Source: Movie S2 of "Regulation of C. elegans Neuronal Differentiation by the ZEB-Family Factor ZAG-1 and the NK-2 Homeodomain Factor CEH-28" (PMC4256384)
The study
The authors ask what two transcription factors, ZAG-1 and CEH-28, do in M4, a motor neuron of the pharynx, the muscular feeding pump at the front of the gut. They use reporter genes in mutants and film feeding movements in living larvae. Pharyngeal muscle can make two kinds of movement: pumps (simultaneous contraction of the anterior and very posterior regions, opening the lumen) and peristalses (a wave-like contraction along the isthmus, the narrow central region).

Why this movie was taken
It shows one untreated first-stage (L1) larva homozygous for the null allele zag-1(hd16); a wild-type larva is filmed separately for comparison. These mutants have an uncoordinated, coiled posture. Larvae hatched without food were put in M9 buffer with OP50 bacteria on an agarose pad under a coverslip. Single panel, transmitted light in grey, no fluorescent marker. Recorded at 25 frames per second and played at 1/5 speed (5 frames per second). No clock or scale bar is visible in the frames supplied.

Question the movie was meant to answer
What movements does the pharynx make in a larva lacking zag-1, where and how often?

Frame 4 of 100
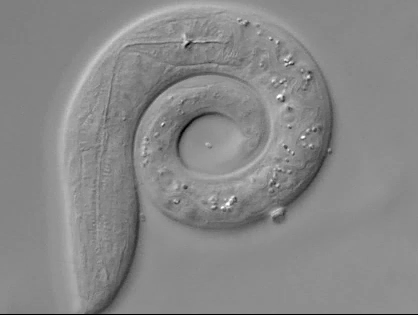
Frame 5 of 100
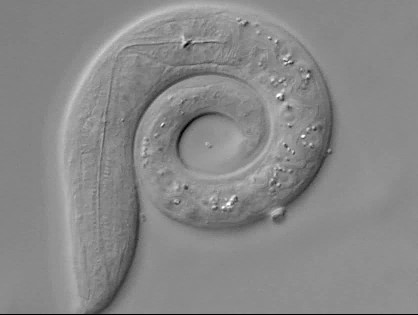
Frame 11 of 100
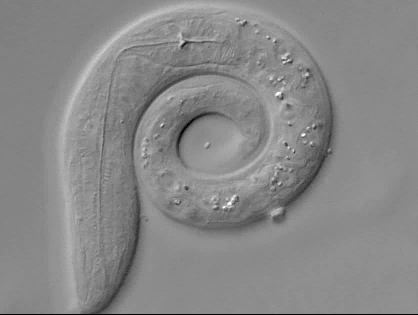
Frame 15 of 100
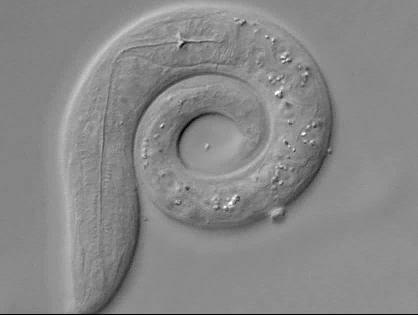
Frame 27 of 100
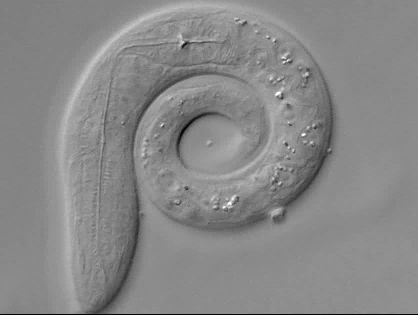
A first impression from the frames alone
Corpus and bulb pump repeatedly, but no peristalsis appears in the posterior isthmus. Seen: the corpus lumen opens and the grinder moves back in seven contractions (openings near frames 4, 28, 45, 67, 79, 90 and 98), while the posterior isthmus lumen stays a thin closed line. Six pumps have enough time after them to judge. Known: M4 is needed for posterior isthmus peristalsis but not for pumping. Inference: without ZAG-1, M4 output fails while the muscle elsewhere remains excitable. The notes cite peristalsis after about 14% of wild-type L1 pumps, so six misses would occur in about 40% of comparable wild-type runs. The film fits the loss but cannot establish it.

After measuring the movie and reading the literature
Throat pumps but never swallows without zag-1
In one worm larva lacking the gene zag-1, none of the six feeding pumps that can be judged is followed by the swallowing wave along the narrow part of the throat, which is what the authors reported.

A worm larva feeds with two throat movements. Pumps open the front of the pharynx and the rear bulb together; now and then a wave follows and carries food along the narrow isthmus. The first reader saw pumps but no wave in this zag-1 null larva and inferred failure of the motor neuron M4.

Two things first. The decisive test of that inference, rescue of zag-1 in M4 alone, cannot be run here and was not reported in the passages read. And one idea of mine failed: I thought the front isthmus still opened late in the mutant, as in wild type, but its timing is centred on the pump, whereas wild type mostly lags.

The observation holds. Seven pumps occur at the listed frames. After 6 of 6 judgeable pumps nothing travels through the posterior isthmus; the score stays at or below 2.0. The largest off-pump signal, at frames 41-42, shows a closed lumen when enlarged.

The method can see a wave: one in five pumps in untreated wild type and one in three with serotonin, both as diagonal tracks. It finds none after seven pumps of a serotonin-treated zag-1 larva. There the score does rise to 3.3 with each pump, so amplitude alone would mislead; but it fades within three frames, does not travel, and the lumen stays thin by eye in the frames viewed after every pump. In arecoline-treated zag-1, 2 of 2 pumps are followed by isthmus opening, so the muscle can respond when its receptors are stimulated directly.

The rear bulb is less certain: the grinder moves only about one pixel more than nearby granules.

The first reader rightly said that one film cannot establish the loss. Six misses have a 40-50% chance even in wild type. The paper supplies the numbers: 0 of 203 untreated pumps in four mutants against 11% of 213 in wild type, and 0 of 222 with serotonin against 30%. M4 loses its ser-7b reporter and others but keeps unc-17 and flp-21. Seen: no wave, and a muscle that can make one. Inferred: that M4 is the cell at fault.

None of this is new. It is the legend of Movie S2, a section heading and a table. The nearest other paper, PMC6499512, restates that M4 ablation abolishes peristalsis. The finding is real, ordinary and already published, and scores low.

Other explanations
Chance in a short clip: not excluded by this film (0.40 at 14%, 0.50 at the paper's 11%, for six pumps). Pooled 0 of 203 at 11% gives 5e-11, but pumps within four larvae are not independent; under 1% for the genotype.
Muscle cannot peristalse: contradicted by S6, 2 of 2; about 2% as sole cause. Partial muscle or receptor weakness as a contributor: about 15%, since arecoline waves are 128 vs 216 ms.
Missed weak wave from faint optics, bend or pump pull: about 5%; the score's amplitude overlaps with non-wave pumps.
General pump weakness or stuffed lumen: about 5%; serotonin raises pumping to 158 per min without waves.

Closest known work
PMC4256384 (source, opened): the same finding with more animals and drug tests; nothing is left as new.
PMC6499512 (opened at passages): nearest other paper, same assay; M4 synapses on posterior pm5, ablation eliminates peristalsis (citing Avery and Horvitz 1987), 14% of wild-type L1 pumps followed by peristalsis. Differs: eat-2 and gar-3, not zag-1.
PMC8989417 (opened at passages): zag-1, ceh-28 and ceh-34 as M4 identity regulators; no zag-1 peristalsis data in the passages read.

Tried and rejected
Late front-isthmus opening retained in the mutant: withdrawn, timing test came out against it. Residual at frames 41-42: no opening on zoom. Residual near the bend at pump frames: simultaneous, does not travel. Wave detection by amplitude alone: rejected, overlaps with non-wave pumps. Briefer mutant pumps (one frame above half height in 6 of 7): not a width measure, and shorter pumps are already in Table 2. Rate about 96 vs table mean 58 per min: a selected four-second clip.

